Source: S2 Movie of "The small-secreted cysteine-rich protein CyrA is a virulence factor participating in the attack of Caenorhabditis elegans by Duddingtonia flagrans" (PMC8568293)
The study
Duddingtonia flagrans catches nematodes with adhesive trapping networks; its hyphae can then pierce the cuticle and grow inside the worm. The authors study CyrA, a small cysteine-rich protein with a signal peptide, and ask where it is found, how it is secreted and what it does during the attack on Caenorhabditis elegans.

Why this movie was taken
It is part of a test of the secretion route using Brefeldin A (BFA), a drug that blocks ER-to-Golgi transport. Fungal strain sNH65 makes CyrA-mCherry (red) from the cyrA promoter. It was grown with C. elegans (N2, no fluorescent marker, according to the methods) on thin low-nutrient agar for 24 h at 28°C, then a piece of agar was laid upside down on a drop of 50 µg/ml BFA. Single panel: red fluorescence over a grey transmitted-light image. The caption says three worms are held by one trapping network. One picture every 5 min; printed clock 0 to 90 min (what 0 min refers to is not stated). Scale bar 20 µm.

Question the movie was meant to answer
In the presence of BFA, what happens over time where the fungus touches the captured worms, and does the amount or position of the CyrA-mCherry signal change?

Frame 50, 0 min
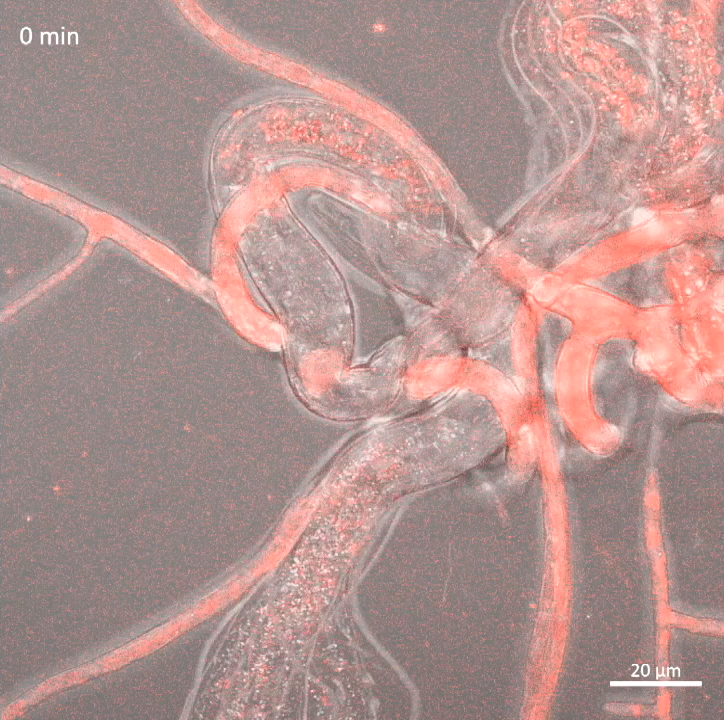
Duddingtonia flagrans is attacking three captured C. elegans from one adhesive trap. Its thick, curved trap cells grip the worms, while narrower hyphae connect to the network. In this kind of attack, a penetration hypha breaches the cuticle with pressure and enzymes, an infection bulb forms inside, and trophic hyphae then grow out to dissolve the worm (PMC11237121). CyrA carries a signal peptide, so it should enter the ER, pass through the Golgi and travel in vesicles to the fungal surface. In untreated attacks it collects at the infection bulb (PMC11237121). BFA blocks the Arf activation that ER-to-Golgi traffic needs, so CyrA made after the block should be held back inside the cell, and growth that depends on secretion may slow.

At 0 min the attack is already under way. CyrA-mCherry fills the trap cells broadly and looks weaker in many of the connecting hyphae. Beside the tip of one trap arm, an evenly labelled body about 9 µm wide lies within the looped worm's outline, probably an infection bulb, although a trap cell above or below the worm could look similar. A smaller labelled bulge sits where the same arm crosses this worm. The granular signal in the worms is probably gut autofluorescence, since N2 carries no marker, so it cannot be read as delivered CyrA. BFA may already be acting, and this movie has no untreated comparison.

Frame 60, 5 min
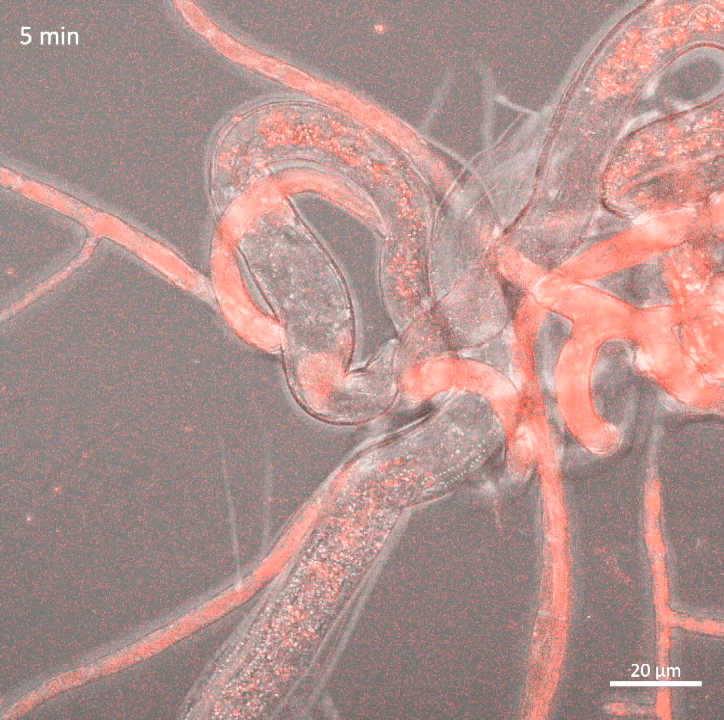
The captured worms are still struggling while the adhesive trap holds them. Between 0 and 5 min, parts of all three bodies shift. The worm at the upper edge refolds most, a blurred tapered end that lay across the looped worm at 0 min swings clear, the looped worm's gut-filled limb swings inward beside the trap arm's tip, and the lowest worm straightens its free end. The trap cells and hyphae barely move, so the worms' muscles, rather than drift of the agar, probably drive this. Faint repeated outlines show that they also move during an exposure. The gripped regions stay put, as expected if the glue resists their pull.

The labelled material inside the looped worm reaches further. A lobe of CyrA-mCherry now runs from the probable infection bulb along the worm's inner body wall, and the strongly labelled area grows from about 75 to 97 µm². The bulb may be sending fungal cytoplasm into a new outgrowth, or label may be entering worm tissue; a small focus change could also have revealed a lobe already there. The trap cells remain broadly filled. The worms' granular signal travels with their bodies, which fits gut autofluorescence. Five minutes is too short to judge BFA's effect.

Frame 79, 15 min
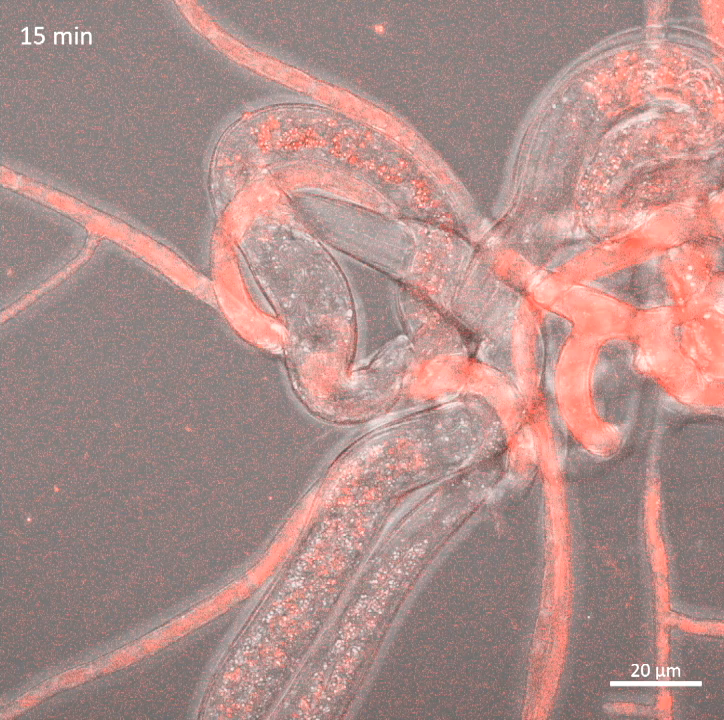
The worms still have working muscles, so the trap holds living prey. The worm at the upper edge curls more tightly. A tapered worm end, probably its own beyond the grip, bends across the loop at 10 min and by 15 min lies straight across the looped worm again. This end has little granular signal, as expected of a head or tail tip outside the gut. The lowest worm probably doubles back beyond the view, because a second limb now lies beside the first. Between the trap arm and the probable bulb, the looped worm's segment hardly shifts while its gut-filled part moves, so glue and perhaps penetration pin it locally without paralysing the whole animal.

The labelled lobe beside the probable infection bulb lengthens by about 3 µm by 10 min and starts to hook across the worm, and the strongly labelled area reaches about 115 µm². A faint labelled band also appears along the outer wall of the neighbouring bend. Because the lobe has persisted and grown for 10 min, fungal outgrowth or leakage of label into the worm explains it better than a passing focus change. CyrA-mCherry remains broad in the trap cells and forms no bright rim on the bulb. BFA therefore has not stopped labelled material from spreading, although the lobe could be using stores made earlier.

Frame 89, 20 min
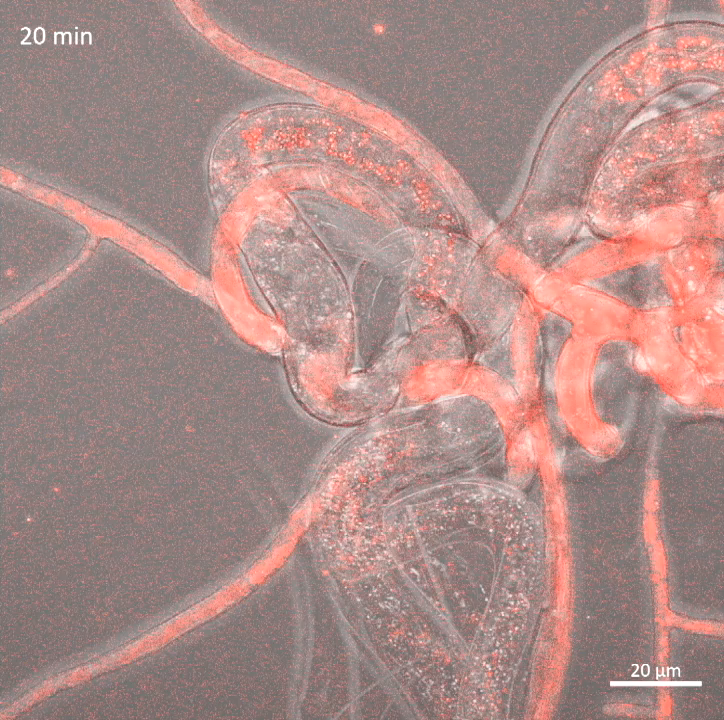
The lowest worm is still fighting hard against the trap, so neither capture nor 20 min of the clock has stopped its muscles. The second limb seen at 15 min now bows out to the neighbouring hypha, and several faint outlines show the body thrashing during the exposure. Its blunt part against the trap cell hardly shifts, so the glue probably holds there while body-wall muscles bend the rest. How the two limbs join is still unclear. The upper worm loosens its curl, and the tapered end lying across the looped worm is now only a faint, blurred outline, consistent with continued movement.

In the looped worm, the probable infection bulb keeps its labelled lobe, which does not clearly lengthen in these 5 min, so its spread is slow or uneven. The trap cells stay filled with CyrA-mCherry, and no bright rim appears on the bulb. The trap arm beside this worm looks clearer, probably because less tissue overlaps it. The lowest worm's gut granules look sparser, but motion blur and focus could explain that.

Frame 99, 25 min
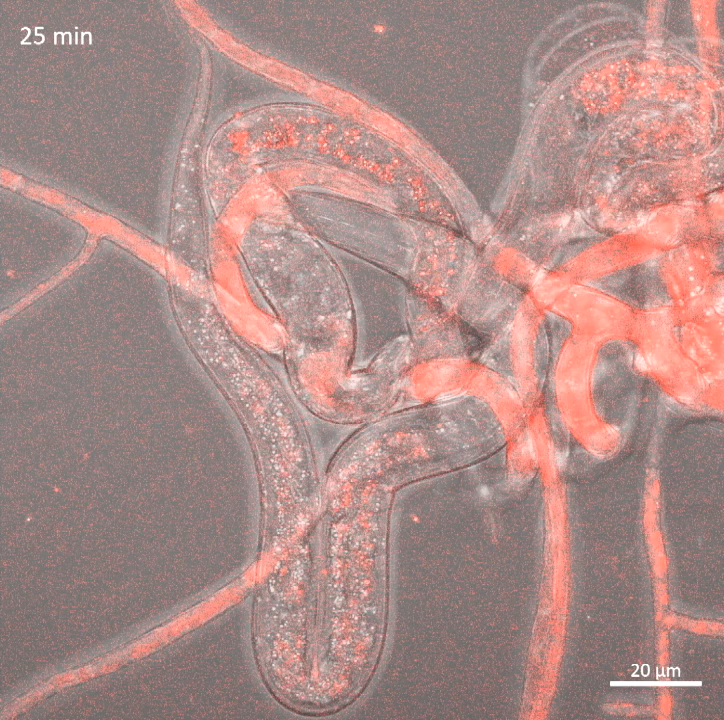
The lowest worm has probably paused between bouts of struggling: its outline is sharp at 25 min, and its body is folded into a hairpin. This settles how its two limbs join, as they are halves of one animal. The blunt, granule-poor end stays against the trap cell, while the free end tapers to a thin tip, as a *C. elegans* tail does. The fungus therefore probably holds this worm by the head. The sharp crease just beyond the grip fits muscles bending a body anchored at one end. Its gut granules are dense again, so the sparseness at 20 min was motion blur. The upper worm is still moving, with several outlines in one exposure.

The probable infection bulb in the looped worm keeps its labelled lobe at about the same length, a second quiet interval after the early extension. CyrA-mCherry remains broad in the trap cells and does not gather at the lowest worm's head grip, so only the looped worm shows label inside its body beyond the gut. That makes general worm autofluorescence a poor explanation for the lobe.

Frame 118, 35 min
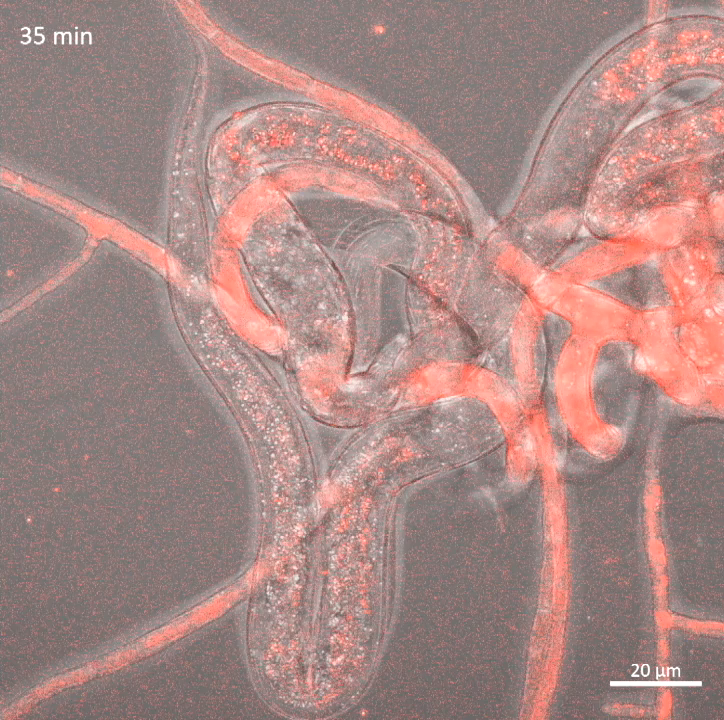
The upper worm has opened its tight curl by 30 min and then holds a broad, sharply outlined loop, probably resting between bouts of struggle. Its tapered end is still active: straight across the looped worm at 25 and 30 min, it bends into a hook by 35 min, with several outlines in one exposure. Muscles beyond the grip therefore still work. The granule-poor stretch running from this tip past the trap junction is nearly 100 µm long, closer to a pharynx than a tail, so this is probably the head. The lowest worm is quiet until 30 min, then shifts slightly at its hairpin bend while its blunt end stays fixed.

The probable infection bulb and its labelled lobe change little, while the band in the neighbouring bend stays visible; the spread is slow here but not lost. No bright CyrA rim forms on the bulb. As the lowest worm's limbs shift, a round labelled body comes into view at its crease by 35 min, on the line of the crossing hypha, whose signal there was only faint at 25 min. It is probably that hypha or its tip, newly uncovered.

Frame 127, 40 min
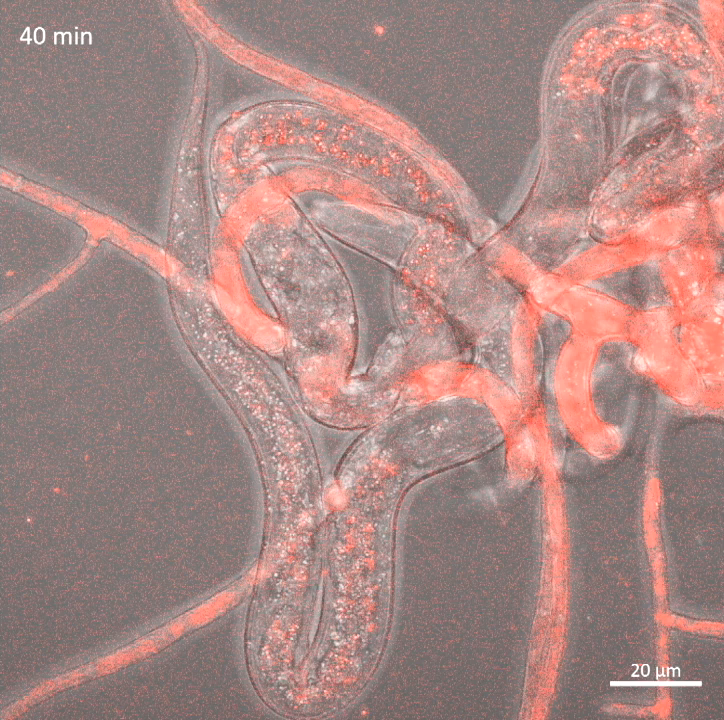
The upper worm can still bend strongly after 40 min of the clock, so neither the trap nor BFA has stopped its body-wall muscles. Its broad loop tightens into a narrow bend, with repeated outlines inside showing movement during the exposure. The tapered end, probably its head, unhooks and lies straight and sharp against the looped worm, perhaps resting while the rest of the body moves. The stretch at the trap junction hardly shifts, consistent with adhesive holding it between two mobile parts.

The lowest worm's limbs part slightly at the hairpin while its blunt end stays anchored. The labelled patch in its crease now looks round and crisp. This is probably the crossing hypha, or its tip, seen through less worm tissue, rather than newly delivered CyrA.

The looped worm may hold a second invasion site. Where the trap arm crosses it, the small labelled bulge seen at 0 min now has a rounded edge projecting into the worm's outline, either a second infection bulb or a side swelling of the arm coming into focus. The first bulb keeps its lobe, and neither body has a bright CyrA rim.

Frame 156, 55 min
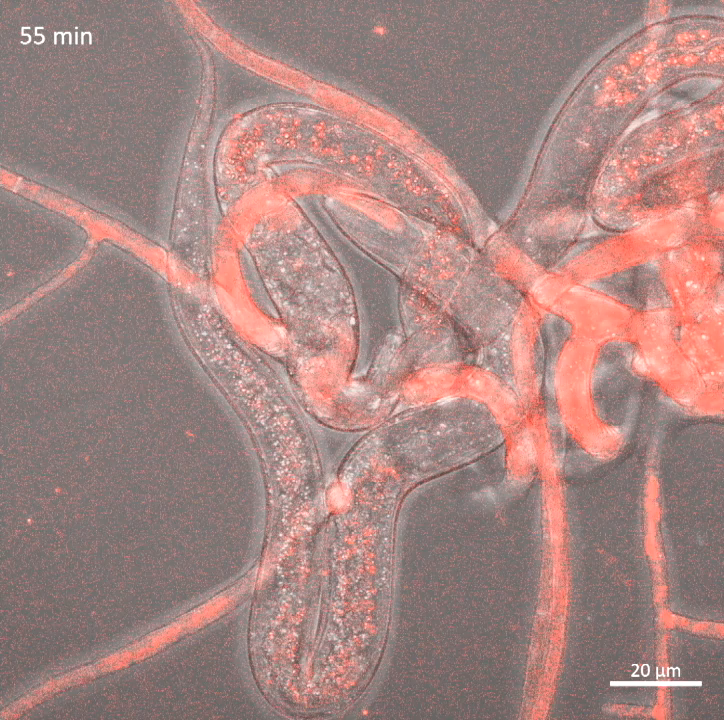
The upper worm makes one more large movement and then goes quiet. Its narrow bend opens by 45 min, then the body keeps nearly the same sharp outline through 55 min. Its probable head slips back a few micrometres along the looped worm by 50 min, so muscle still shifts it slightly. This could be rest, fatigue or weakening from the attack, and pictures 5 min apart can miss brief bouts. The lowest worm brings its limbs closer at the hairpin by 45 min, then stays mostly still.

Inside the looped worm the fungal label spreads again. The strongly labelled area at the probable infection bulb rises from about 130 µm² at 40 min to about 180 µm² at 55 min, as the lobe on the inner wall and the band in the bend both brighten. The rounded body under the trap arm also widens. BFA has therefore not halted this invasion or leakage, but no bright rim forms on either body.

The round patch in the lowest worm's crease lines up with the crossing hypha and does not extend, which could reflect a BFA-slowed or resting tip. The labelled streak in the probable head lines up with the trap arm, so overlap explains it better than delivery.

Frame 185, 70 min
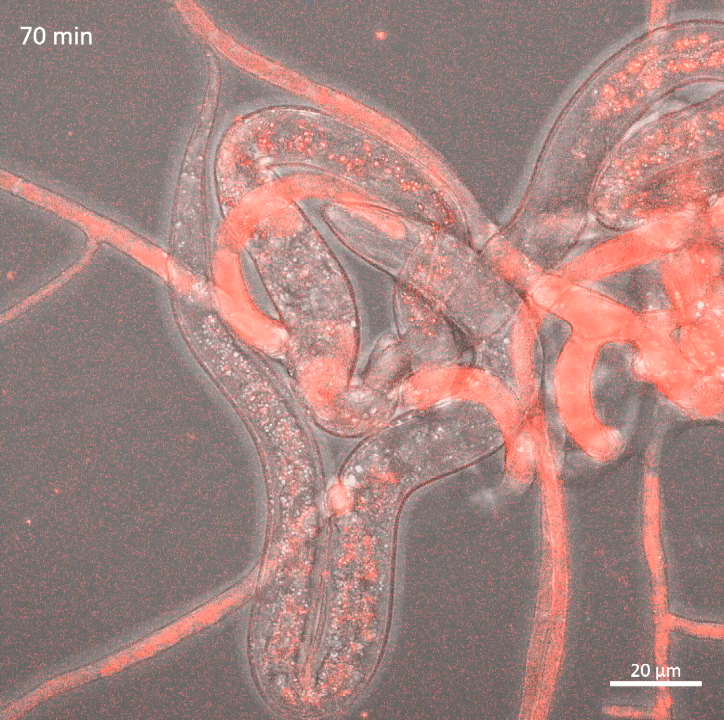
The three worms have almost stopped struggling, while the fungus's label keeps spreading inside one of them. From 55 to 70 min their outlines stay sharp and nearly fixed; only the tail tip of the lowest worm and the probable head of the upper worm move by a few micrometres. Rest, fatigue or progressive damage could explain a quiet spell this long in all three, and stillness does not prove death.

In the looped worm, the strongly labelled area around the probable infection bulb grows from about 180 to 230 µm². The lobe on the inner wall becomes a solid patch reaching across much of the worm, and the rounded body under the trap arm widens too. Slow growth of fungal cells filled with label fits best, though released CyrA in worm tissue could look similar. The bulb brightens throughout rather than at its rim.

In the lowest worm, the sharp-edged clear zone behind the gripped head becomes more granular, with small refractile droplets near the crease by 65 to 70 min. A rounded clear body also appears at the bend of the looped worm at 60 min and is less distinct by 70 min. Early tissue breakdown could cause this, but so could fluid movement or focus.

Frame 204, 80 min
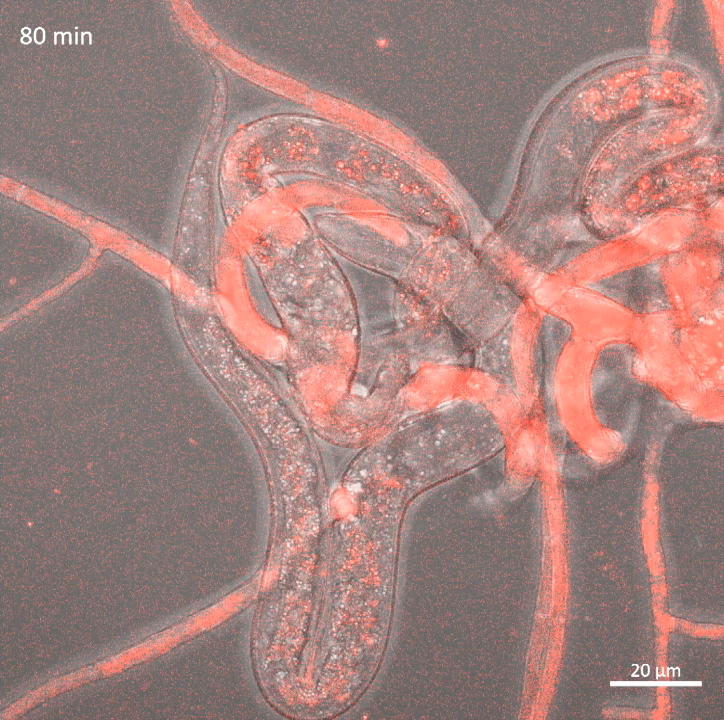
The upper worm's body-wall muscles still work: after a small shift by 75 min, it folds its body into a tight hairpin by 80 min. Its earlier stillness was therefore not lasting paralysis. The stretch at the trap junction stays put, as expected if glue holds it between two mobile parts. The worm's gut granules travel into the fold, again fitting autofluorescence. The trap arm, the looped worm's bend, the neighbouring hypha and a speck in the agar all shift by about 1.5 to 2 µm together, while nearby trap cells do not, so local movement of the agar explains this better than the worm straining the network.

The labelled region in the looped worm goes on enlarging, from about 230 µm² at 70 min to nearly 290 µm² at 80 min, and the body under the trap arm also widens. Beside that body, a clump of gut-like granules has gathered in a stretch that had few, perhaps pushed aside as fungal tissue takes up space. The contour near the lower bend becomes more sharply indented, perhaps from displacement or local collapse. The lowest worm barely moves, apart from its tail tip.

The crossing hyphal tip does not clearly grow, and no bright CyrA rim appears on the bulb.

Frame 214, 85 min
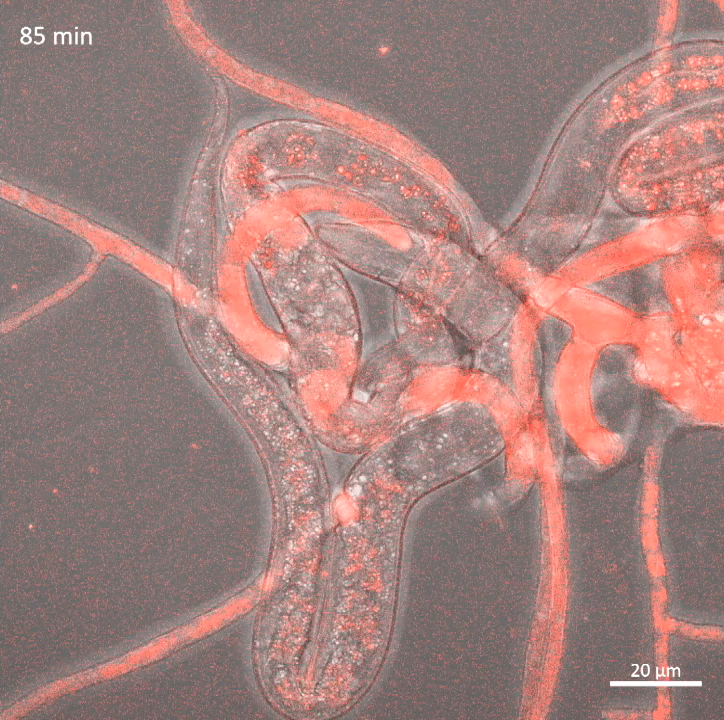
The upper worm is still using its body-wall muscles: it opens the tight hairpin of 80 min into a broader fold that pushes out of view. Its gut granules move with it, and the front end of the gut shifts several micrometres from the trap junction, while the stretch at the junction stays put. Two strong bends in ten minutes make rest a better explanation than lasting fatigue for this worm's earlier stillness.

In the lowest worm, the edge of the clear zone behind the gripped head is sharper again, so focus or fluid movement probably explains its changing outline. The small refractile droplets near the crease remain, however, and early tissue breakdown is still possible.

In the looped worm, the label around the probable infection bulb stays large at about 300 µm², with the inner-wall lobe and the band around the bend both bright. The body under the trap arm keeps its rounded edge, with the gut-like granules clumped beside it. The agar under this worm shifts by about another micrometre, which can explain the new outlines near its lower bend. The crossing hyphal tip does not extend. CyrA-mCherry stays broad in the trap cells and inside the bulb rather than collecting as a rim.

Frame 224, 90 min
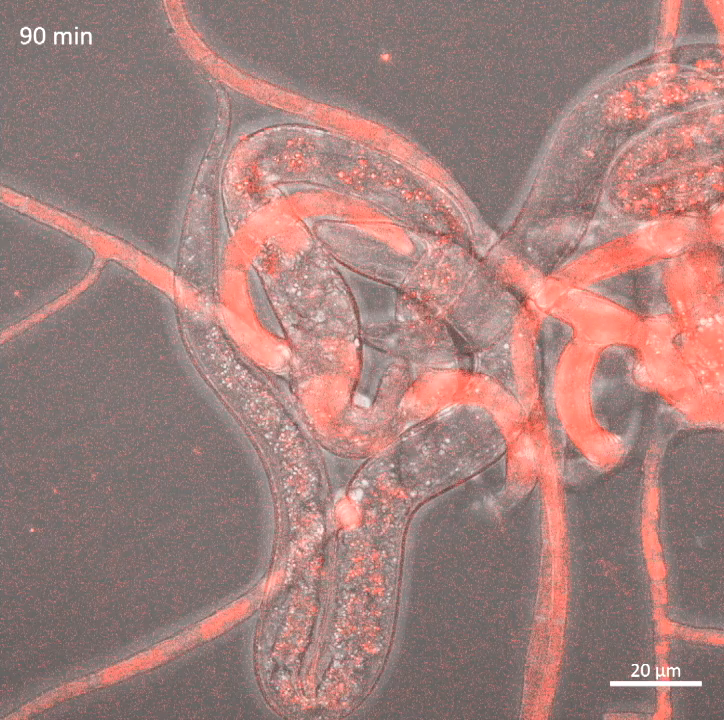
By 90 min the fungus still holds all three worms, and in the looped worm its labelled material now occupies much more of the body than at 0 min. The strongly labelled area at the probable infection bulb has grown from about 75 to about 330 µm², through the lobe on the inner wall and the band round the bend. The gut signal, the connecting hyphae and the lowest worm's gripped head change little over the same time, so a general rise in brightness does not explain it. A rounded labelled body under the trap arm has widened as well, probably a second bulb. No trophic hypha can be picked out, so growth of label-filled fungal tissue and release of CyrA into the worm remain alternatives.

The upper worm keeps the broad fold of 85 min with only a slight shift, and its probable head blurs where it lies across the looped worm. The looped worm's finger-like outline beyond its bend, already visible at 80 min, shows clearly again; part of this reflects a further agar shift of 1 to 2 µm. The lowest worm's head stays gripped.

The crossing hyphal tip shows no clear growth. The bulb has no bright CyrA rim, as expected if BFA blocks export to its surface, but clipped brightness could hide a weak one. This movie alone has no untreated comparison.

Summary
*Duddingtonia flagrans* holds three *C. elegans* with an adhesive trap and has probably penetrated one of them. At 0 min, CyrA-mCherry fills the trap cells, and an evenly labelled body about 9 µm wide inside the looped worm is probably an infection bulb. A labelled lobe reaches along the worm's inner wall from 5 min, and a band appears in the neighbouring bend by 15 min. After a slow stretch to about 40 min, both keep brightening and spreading; the strongly labelled area grows from about 75 to 330 µm². A rounded body under the trap arm, perhaps a second bulb, also widens. Gripped regions stay anchored while muscles bend the rest. Struggling is strong through 20 min. The lowest worm, probably held by the head, folds into a hairpin by 25 min and then mostly rests. The upper worm bends at 40 min, rests from about 50 to 70 min, then folds and reopens at 80 to 85 min, so its muscles had not failed. Late shifts of the trap arm and nearby hyphae follow the agar.

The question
The answer is partial. With BFA present, the amount and extent of label do change: they rise inside the looped worm, while its gut signal, the connecting hyphae and the lowest worm's gripped head change little. What does not appear is a bright rim. In the untreated companion movie of the same strain, CyrA-mCherry appears after about 35 min and forms a bright ring round the infection bulb by about 60 min; here the bulb is filled throughout, with no ring. That difference fits label kept inside fungal cells when ER-to-Golgi transport is blocked, and other secreted proteins stay in hyphae under BFA (in an oomycete, PMC5601276). It does not prove it: the two movies show one site each with different display settings, the brightest parts here are clipped, and spreading label could include CyrA released into the worm.

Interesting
1. Invasion seems to continue under BFA. The labelled lobe extends about 6 µm in the first 10 min, then thickens to 90 min. The fungus may use wall material and membrane already exported, or BFA may act slowly under the agar. I am confident that the label spreads, less so that it marks growth; a cell-wall or membrane marker in z-stacks, with and without BFA, would test it.

2. The crossing hypha ends in a round, labelled patch between the lowest worm's folds, which comes into view at 35 min and does not visibly extend to 90 min. BFA may have stopped tip growth there, or the tip may be resting or seen end-on. I am fairly confident of the lack of extension, but not of the cause. BFA washout and a vesicle marker would help.

3. Under the trap arm, a labelled bulge becomes a rounded body by 40 min and widens, and gut-like granules clump beside it by 80 min. It may be a second infection bulb displacing gut, or a swelling of the arm outside the worm. Confidence is low; optical sections would separate these.

